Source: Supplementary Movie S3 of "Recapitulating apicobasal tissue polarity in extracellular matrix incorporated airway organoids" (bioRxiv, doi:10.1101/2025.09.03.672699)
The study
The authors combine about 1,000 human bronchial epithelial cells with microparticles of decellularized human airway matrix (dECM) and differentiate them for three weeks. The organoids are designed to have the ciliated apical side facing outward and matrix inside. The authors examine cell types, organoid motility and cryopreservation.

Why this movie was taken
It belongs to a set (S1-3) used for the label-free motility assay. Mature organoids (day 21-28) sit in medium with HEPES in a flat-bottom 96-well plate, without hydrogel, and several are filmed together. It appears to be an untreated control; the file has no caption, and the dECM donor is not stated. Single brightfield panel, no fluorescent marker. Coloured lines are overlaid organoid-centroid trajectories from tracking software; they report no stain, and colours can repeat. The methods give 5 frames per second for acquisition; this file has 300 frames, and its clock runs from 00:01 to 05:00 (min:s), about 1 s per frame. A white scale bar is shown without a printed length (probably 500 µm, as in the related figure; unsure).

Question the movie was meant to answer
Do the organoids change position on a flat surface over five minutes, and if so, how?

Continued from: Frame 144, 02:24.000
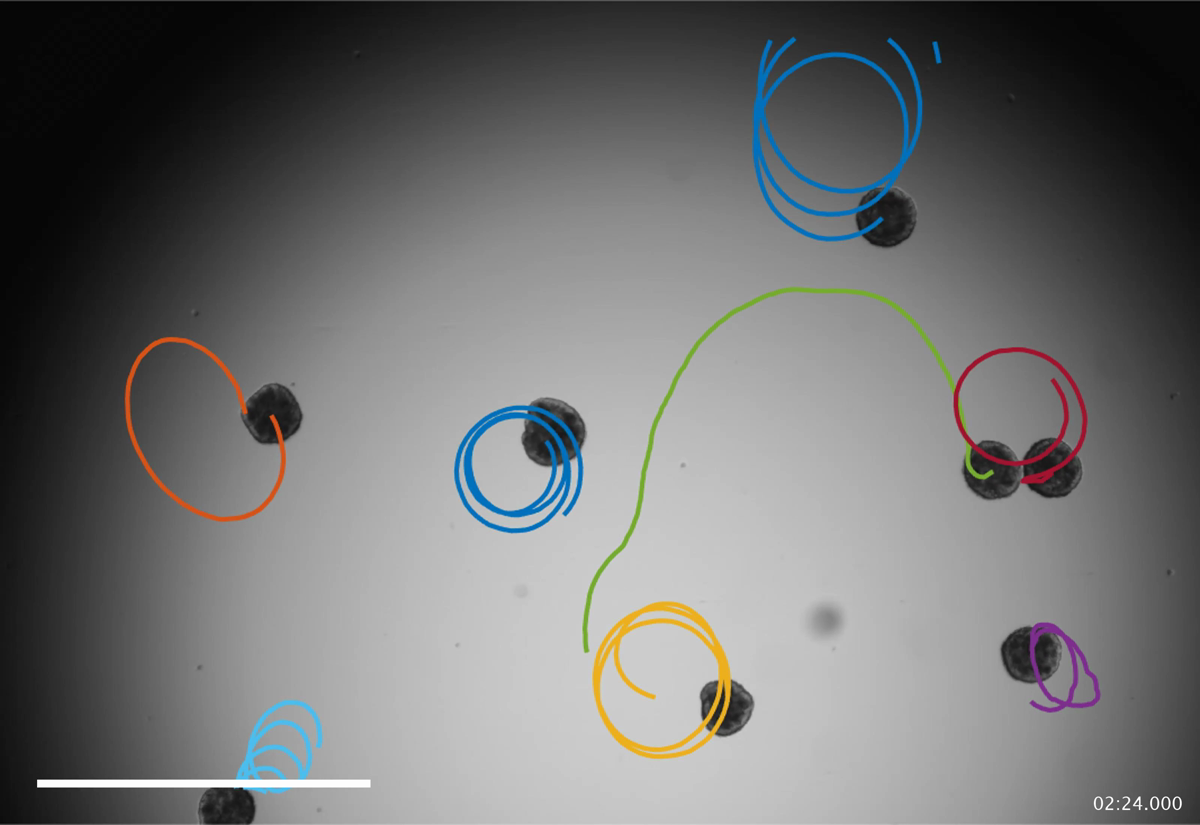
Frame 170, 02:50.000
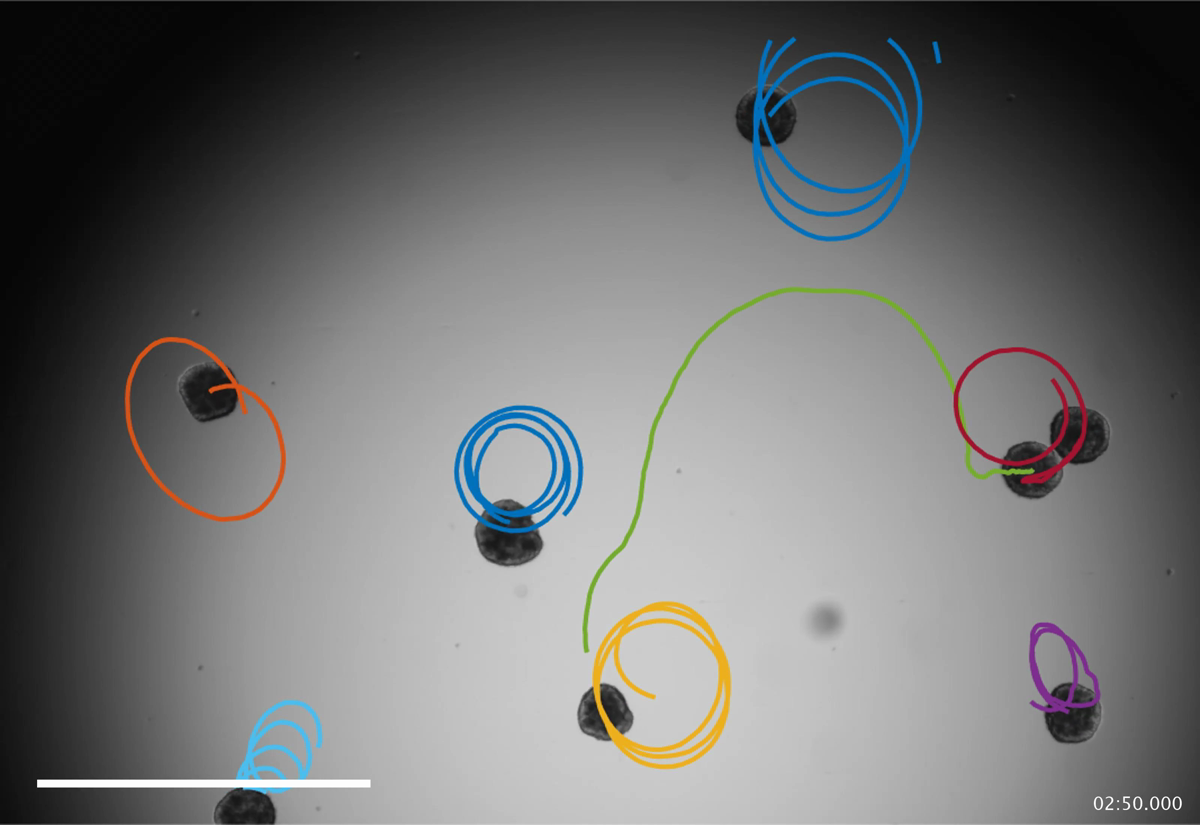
The round and upper-right organoids remain rim to rim, now for nearly 40 seconds, and creep along at well under half their solitary speeds. The round one moves toward its partner, while the upper-right one slides up and away, backward relative to its former clockwise course. The line joining them swings another 35° or so counterclockwise, and for most of this time both bodies turn with it by nearly the same angle. The rolling has thus stopped and the two rotate as a locked pair, against the clockwise sense each had alone. Opposed ciliary thrusts could produce this slow, turning pair, with the round organoid pushing; mucus, cell adhesion or interlocked surfaces might hold the contact still, although locking alone does not show which.

The uppermost organoid's loop top has dropped by about 0.4 body diameter, matching its loop bottoms, so the whole orbit is migrating. The central organoid keeps its rhythm of about 45 seconds, its speed and its inward-facing notch, so its ciliary output still looks steady. The left organoid starts a second, tighter counterclockwise loop. The lower-left one leaves view and returns, still circling.

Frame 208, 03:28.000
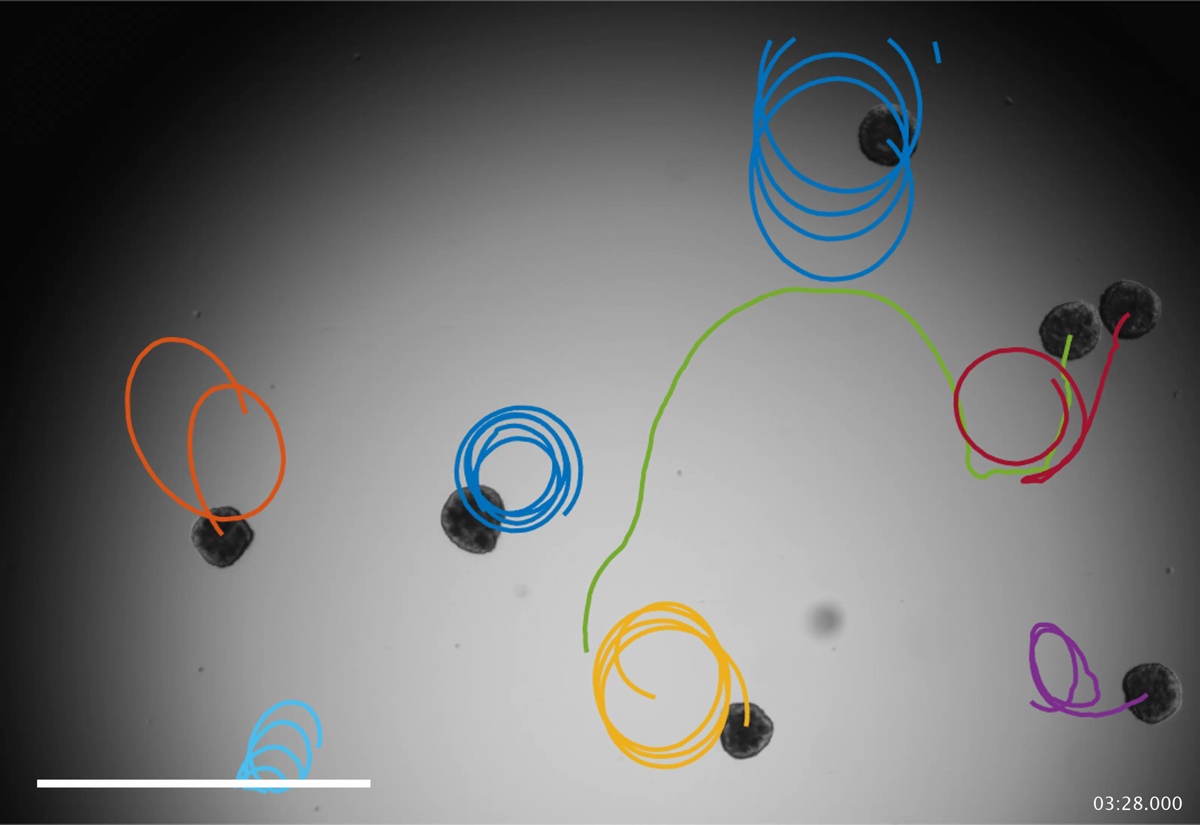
The touching pair no longer stalls: it now travels as a unit, moving about two body diameters up and away from the upper-right organoid's old loop. The round organoid turns from sideways to upward, and the pair speeds up stepwise until, in the last 13 seconds, both move nearly one and a half to two times faster than in the 13 before, at or slightly above their solitary pace. The line joining them swings slightly counterclockwise, then reverses as the round organoid draws alongside. Their ciliary thrusts have probably become more nearly parallel. The lock also slips: around 03:11 to 03:23 the round body rolls about 20° counterclockwise while the joining line starts to swing the other way and the partner hardly turns, and a slight parting of the rims follows. Rims remain at or near contact after some 75 seconds, but this slip argues against a rigid epithelial bond; mucus or near-field flow could still hold them.

The lower-right organoid leaves its narrow loop on a broad arc, somewhat more slowly than before, suggesting weaker torque rather than stronger thrust. The uppermost orbit drops by about 0.7 body diameter, more than before, so its migration steps are not fixed. The central organoid laps in 42 to 44 seconds at its usual speed, its orbit now centred slightly lower. The lower-left organoid has slipped out of view again, still circling when last seen.

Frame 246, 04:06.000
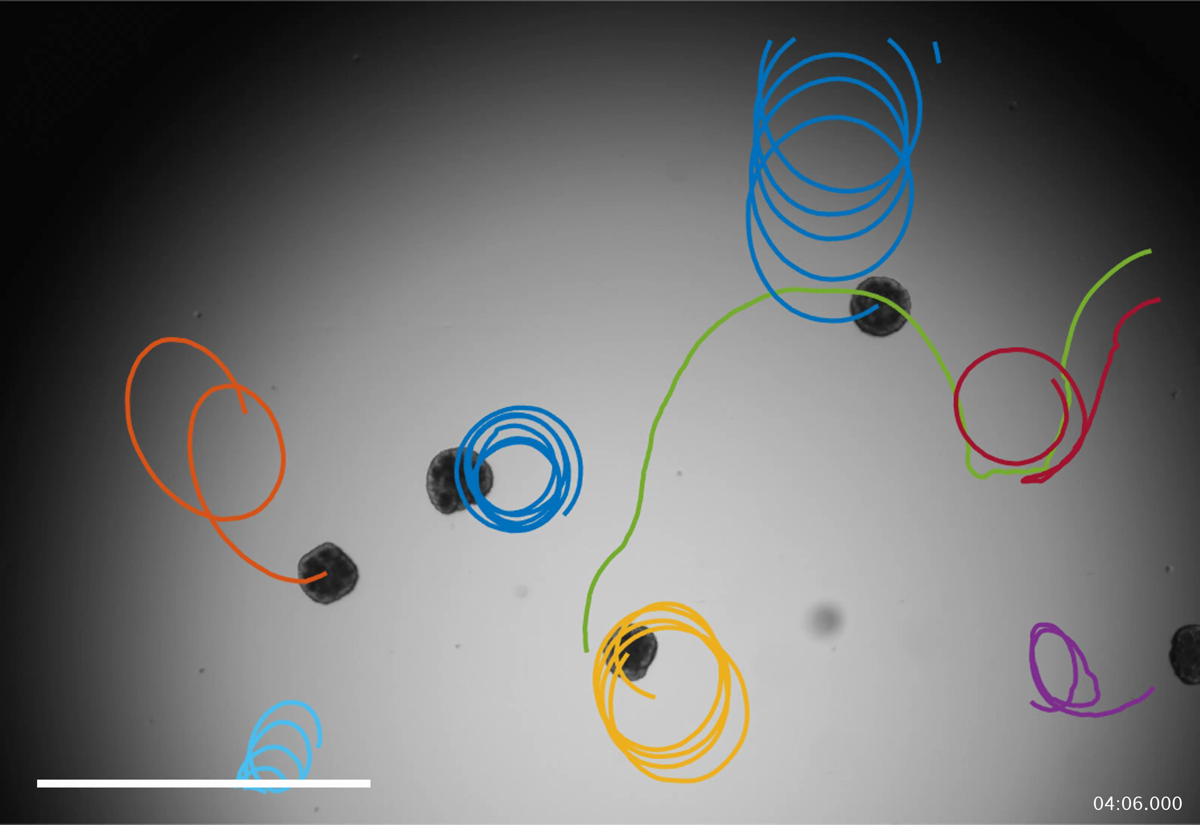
The central organoid keeps its ciliary output nearly constant: it completes seven-eighths of a counterclockwise lap at an even rate, about 43 seconds per turn. Its body follows a circle only about a tenth smaller than the first lap, centred slightly lower.

Other orbits also migrate downward. The uppermost shifts by about 0.7 body diameter again, the lobed one about a third, mostly sideways, and the left organoid leaves its loop on a broad, still counterclockwise arc. Specks settled on the plate stay put, but several that were still suspended earlier drifted downward too. Weak flow above the plate and a slight plate tilt therefore both remain possible, while the unequal steps leave room for individual causes.

The touching pair leaves view still rim to rim. Its joining line swings some 70 to 80° clockwise before the exit as the round organoid overtakes, and both bodies turn clockwise with it by similar angles. After the slip the two are thus turning together again, now in the sense each had alone, so contact no longer suppresses their torques. Whether they adhere stays unresolved.

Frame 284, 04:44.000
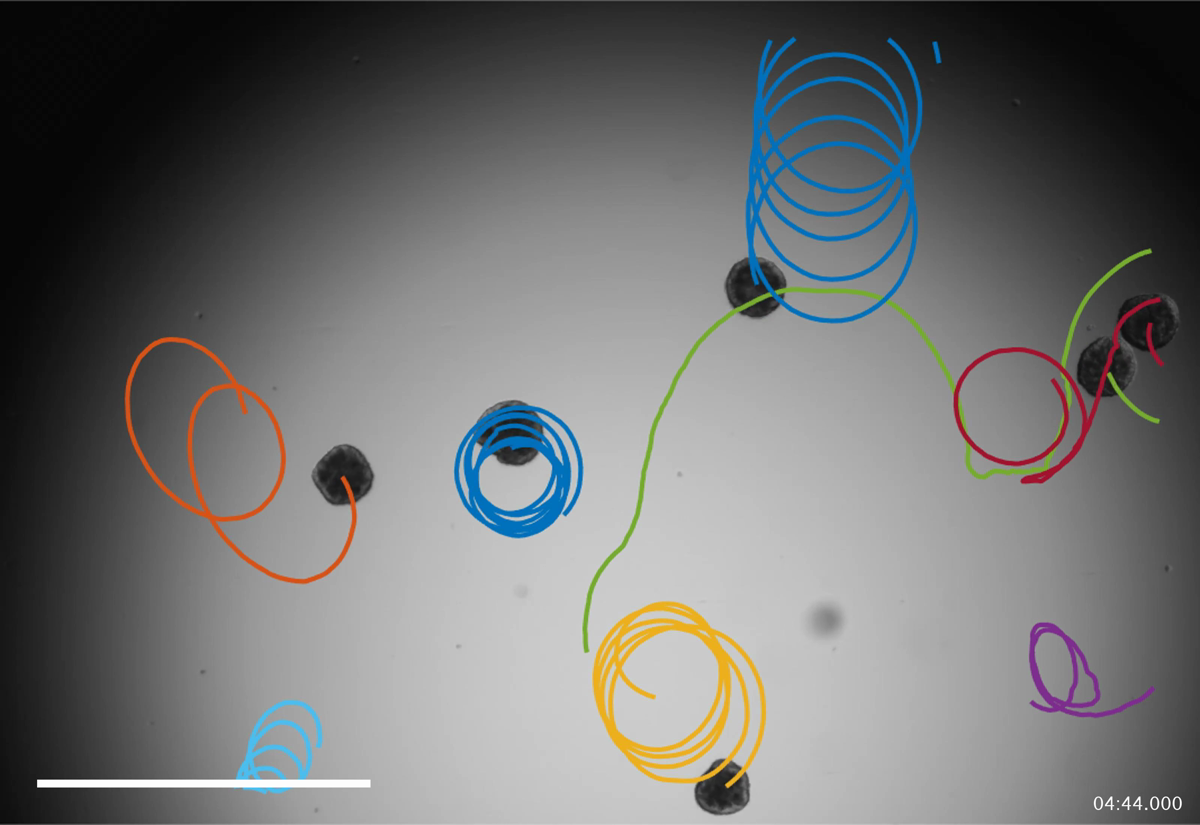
The touching pair now behaves almost like one swimmer. Two organoids, almost certainly the same pair, re-enter about two body diameters below their exit, rims still at or near contact. Over some 19 seconds their joining line swings about 70° clockwise, close to the turn in their shared heading, and both bodies turn with it by almost the same angle, so neither rolls or slides on the other. Both circled clockwise when alone, so their ciliary torques probably add. This locked turn makes adhesion, perhaps by mucus, more plausible than the earlier slip suggested, although near-field flow could still hold them together.

The left organoid's broad arc was temporary: it bends upward again, still slow and counterclockwise, so its torque persists while its orbit shifts. The uppermost loop's top drops by nearly half a body diameter, and the lobed organoid's clockwise loop moves further sideways and down, extending the shared drift bias. The central organoid covers about four-fifths of a lap at its usual rate, so sustained ciliary output remains likely. The lower-right organoid leaves view.

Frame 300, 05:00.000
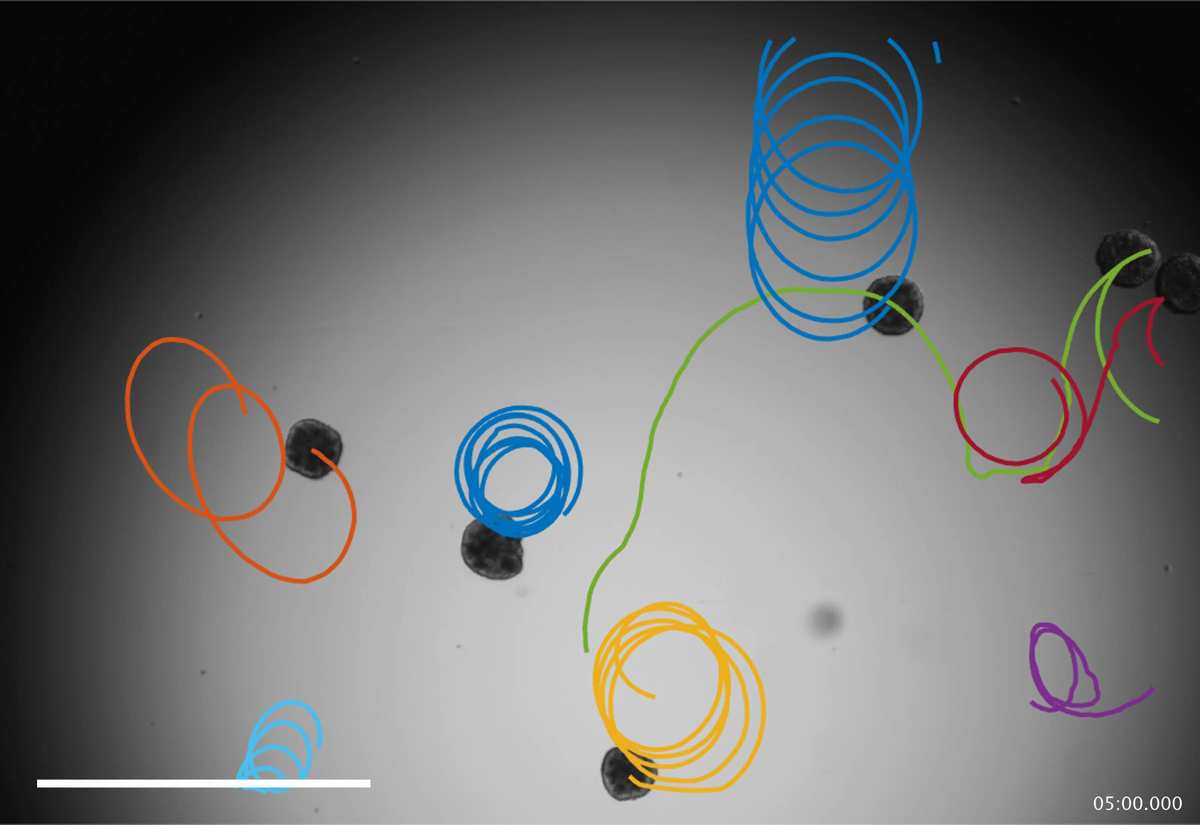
The touching pair keeps turning as one swimmer. The line joining them swings a further 70° or so clockwise, again close to the turn in the round organoid's heading, while their spacing hardly changes and both bodies keep pace with the line. About 140° of joint rotation over some 35 seconds, with no visible sliding or rolling, strengthens the case for adhesion, probably by mucus, although flow between their cilia could still hold them and no separation has tested it.

The isolated organoids keep their turning senses to the end. The central one covers about three-eighths of a lap at its usual rate, the left one creeps up along its counterclockwise bend, and the lobed one rounds its loop bottom clockwise. The uppermost loop's bottom drops only about 0.3 body diameter, so its migration has slowed.

Over five minutes, then, the organoids do move, mostly by circling with persistent handedness on drifting orbits. Tissue-fixed ciliary thrust and torque explain this best, but only imaging or blocking the cilia would prove it.

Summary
Each organoid is a ball of human bronchial epithelium around airway matrix, intended to carry its cilia outside. Free of fixed tissue, it probably swims on its own ciliary thrust, while uneven ciliary layout adds torque. All eight moved by 00:09. Five turned counterclockwise and two clockwise; the round one ran nearly straight before bending weakly clockwise. The central organoid kept its notched face toward its orbit centre and lapped about every 42-48 s at an almost constant speed, so its output stayed nearly steady. Slow organoids could still turn clearly, separating thrust from torque.

Neighbours mattered mainly at close range. The round organoid passed the uppermost without capture (01:26-01:35), although its path and its body turn briefly came apart, then met the upper-right one at 02:11. The round one was first rolled backward against its partner. The pair then locked and crept (02:24-02:50), slipped once as it regained speed (before 03:28), and turned as one swimmer (04:44-05:00). Meanwhile several orbits migrated toward the same side of the field. Five organoids slipped out of view, for good (lower-left, lower-right) or for a time (the uppermost and the pair), so halted tracks do not mean halted cilia.

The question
Yes: the organoids change position, and the movie answers this clearly. At 00:01 and 00:39 all have moved, in different directions, while settled specks stay put, which excludes stage drift. They move mainly by persistent, individually handed circling on slowly shifting orbits (01:26, 02:24, 05:00). Speeds range from about 0.17 body diameter per second (the uppermost) to 0.05 (left and lower-right). Path length and net displacement therefore differ: the central organoid runs more than six laps yet ends just over one body diameter from its start, whereas the round one ends about eleven away. The mechanism is answered only partly. Body turns follow path turns closely in most organoids, and with mixed handedness this supports ciliary propulsion. In another movie of the same set one organoid stays fixed for five minutes while others swim around it, so mere suspension in a well does not carry every organoid along. Cilia are unresolved, however, and no blocked control is shown here.

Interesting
1. Each organoid largely keeps its own turning sense, and the central one turns once per orbit. Ciliary layout may be a stable fingerprint of each tissue. In related self-propelled human airway spheroids, circling was the most persistent of the movement types, and circling and straight movers differed in the symmetry of their cilia about the movement axis [PMC10811512]. I am fairly confident of the behaviour, moderately of the cause. Test: refilm the same organoids after flipping them, then map acetylated tubulin and beat direction.

2. The round and upper-right organoids stay at or near contact from 02:11 whenever visible. They roll, lock, slip and finally rotate together, both bodies turning with the line that joins them (their identity after re-entry is almost certain). Mucus adhesion or near-field flow could bind them; the early rolling and later slip argue against a rigid bond. Another movie of the set also shows two organoids meeting and travelling out of view together. Confidence is moderate for the pairing, low for its cause. Test: mucolytic treatment, tracer beads in the gap, and gentle separation.

3. The uppermost, lower-left and lobed orbits migrate toward the same side, regardless of handedness; the central one shifts only slightly. A few suspended particles drifted the same general way before they settled, and one was swept ahead of the approaching left organoid (02:00-02:11), so weak flow is a real candidate beside tilt. In another movie of the set, a circling organoid's loop ends up migrating the opposite way, so the bias is not common to every well. The migration is clear, its cause uncertain. Test: rotate or tilt the plate, and add passive, organoid-sized beads.

